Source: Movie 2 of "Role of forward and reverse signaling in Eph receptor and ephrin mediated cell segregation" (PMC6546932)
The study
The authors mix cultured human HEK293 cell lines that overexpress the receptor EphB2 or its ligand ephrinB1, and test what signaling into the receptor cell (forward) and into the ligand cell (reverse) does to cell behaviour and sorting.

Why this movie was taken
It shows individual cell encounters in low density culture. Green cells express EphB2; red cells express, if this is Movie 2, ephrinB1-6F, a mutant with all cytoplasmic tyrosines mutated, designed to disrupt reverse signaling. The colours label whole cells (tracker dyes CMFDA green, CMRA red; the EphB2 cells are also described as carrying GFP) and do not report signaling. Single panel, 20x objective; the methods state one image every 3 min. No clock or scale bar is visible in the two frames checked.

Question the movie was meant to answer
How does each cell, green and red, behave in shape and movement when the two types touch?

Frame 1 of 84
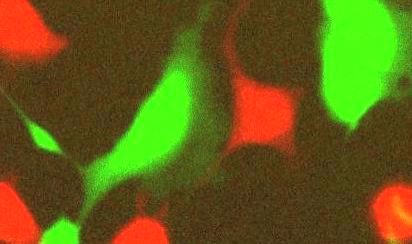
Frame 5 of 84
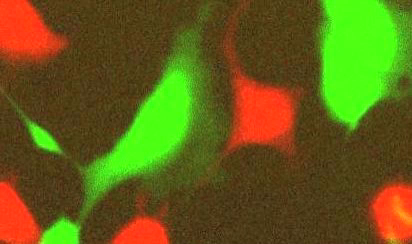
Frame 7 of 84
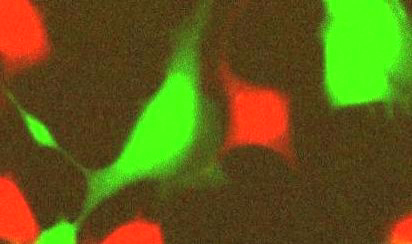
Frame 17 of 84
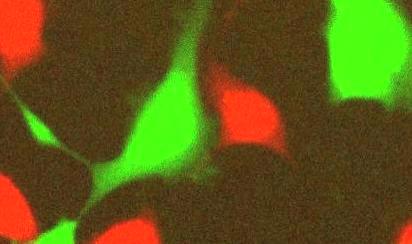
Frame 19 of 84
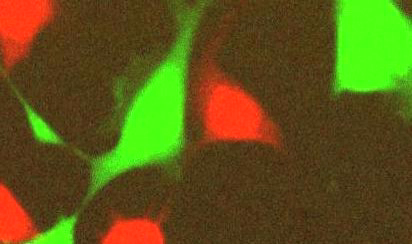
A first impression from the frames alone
The likeliest contact site is the last part of the EphB2 cell to let go, not the first. Seen: the facing EphB2 lamella thins along the flank, while the part overlapped by the ephrinB1 corner process condenses into a brighter lobe (frames 7-18). Later a tail persists where the two signals cross (frames 31-42). It vanishes by frame 43, when the EphB2 body moves off. Simple local collapse would predict early loss at the contact. Inference: EphB2-ephrinB1 complexes or another adhesion may tether the membranes until cleavage, endocytosis or tension frees them, so withdrawal could start next to the contact and finish at it. Ordinary retraction with one surviving substrate adhesion would look the same.

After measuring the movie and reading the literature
A cell lets go, reaches back, then leaves
In one encounter, the bright patch of an EphB2 cell beside its ephrin-carrying neighbour was not a lasting tether: it disappeared within one imaging step together with the rest of that edge, a new small process then grew from the same corner, and that process was gone when the cells parted.

Two limits come first. This is one encounter, and whole-cell dyes cannot show receptors or adhesions, so the proposed tether cannot be tested here. The only comparable encounter, in Movie 1, speaks against it.

A cell carrying EphB2 normally pulls back where it touches a cell carrying ephrinB1. The first reader proposed that here the touching corner condenses, persists as a tail and lets go last.

The file holds 14 separate images, each shown six times. Fig 2B shows the same field, labelled EphB2 with ephrinB1-6F, so this is Movie 2.

Several parts are real. The facing lamella narrows from 19-42 pixels to 3-8 by image 4. A bright lobe appears at the lower corner in images 2-3, and a tail in images 5-7 has gone by image 8. Drift and colour bleed do not explain them.

The link between lobe and tail fails. In image 4 the lobe's place is at background (58.3 against 56.8, spread 1.75), and so is the future tail site (57.6). That site then brightens to 76.5 and 87.8 as the tip advances 22-23 pixels. So the corner cleared in the same interval as the remaining flank, then grew a new process. Green is not raised where red overlaps it (36.3 versus 34.9; 40.2 versus 41.7), and most of the image 5-6 tail lies where no red is detected. Such growth is common: nine advances of at least 20 pixels occur in the movie, eight away from this contact. An equally prominent lobe forms on the opposite edge.

Two measurements go the other way. In image 7 the flank has opened 7-9 pixels while the corner still overlaps red, as a last adhesion to neighbour or dish would give. And after separation the free corner did not regrow as far in images 8-12. In Movie 1 the facing edge flattens across the contact and leaves no tail: 0 of 1.

The paper already describes collapse at the contact and EphB2 in retraction fibres that touched ephrinB1 cells. Contacts that resist retraction, a last cell to detach, retraction fibres and renewed probing are reported in frog embryos (PMC3046958); removal of complexes before separation is established (PMC6781437; PMC5836524). I conclude: ordinary collapse, brief re-protrusion and withdrawal, about 75% likely. Deciding on a tether in images 6-7 needs many collisions with membrane and adhesion labels at faster sampling.

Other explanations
1. EphB2-ephrinB1 (or N-cadherin) tether that lets go last (about 15%, only for images 6-7). SEEN FOR: image 7 geometry; the paper finds p-EphB2 with ephrinB1 in some retraction fibres, including 6F cultures. AGAINST: the corner was cleared in image 4; no green enrichment over red; tail tip mainly off the red cell; no tail in Movie 1 (0 of 1). UNTESTED: receptor location.
2. Attachment to the dish alone (part of the best explanation). FOR: pointed corner without red contact. AGAINST: a passive fibre should not regrow by 22-23 px between images 4 and 5.
3. Display or overlap artefact (about 5%). Bleed and drift are absent and the signals far exceed background boxes, so shapes are real; clipping limits what intensity means.
4. Early local collapse at the contact, as the paper describes. Compatible: corner and remaining flank both clear between images 3 and 4; sampling cannot order them.

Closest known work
Nearest: PMC3046958 (passages read), Xenopus germ layer boundary with EphB/ephrinB signalling. Same: contacts 'seemed to resist retraction', one cell 'is last to detach', taut retraction fibres span gaps, detached cells emit protrusions into the cleft, and attachment and detachment alternate. Differs: tissue explants, not isolated HEK293 collisions. Left as new: only the sequence in one HEK293 encounter.
PMC5550979 (passages read): same HEK293 EphB2/ephrinB1 system; mean contact 25 min, 84% collapse, actin-rich retraction fibres in gaps, adhesion-repulsion cycle suggested. Differs: no map of which edge lets go last in the passages read.
PMC6781437 (passages read): EphB2/ephrinB1 trogocytosis needed for rapid detachment; discusses delayed scission. Differs: labelled receptors and perturbations.
PMC5836524 (passages read): complexes must be removed or dissociate before cells repel.
PMC2753297 (abstract only): ADAM10 shedding as adhesion-to-repulsion switch.
PMC5988567 (abstract only): matrix adhesions disassemble at the contact in neural crest.

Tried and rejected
Stage drift (nil). Red-to-green bleed (none). Repeated frames: 'persistence' over frames 31-42 is two images. Whole-body component tracking merged cells in many images and was discarded. Isolated row-gap outliers (for example -51 in image 7) were ignored as noise. Tail as a unique regrowth: rejected, since 8 other advances reach at least 20 px. Repeat of the regrowth at the free corner: not found in images 8-12, which counts against my reading that this corner regrows on its own. Collisions in Movies 3-4 not scored: too dense.

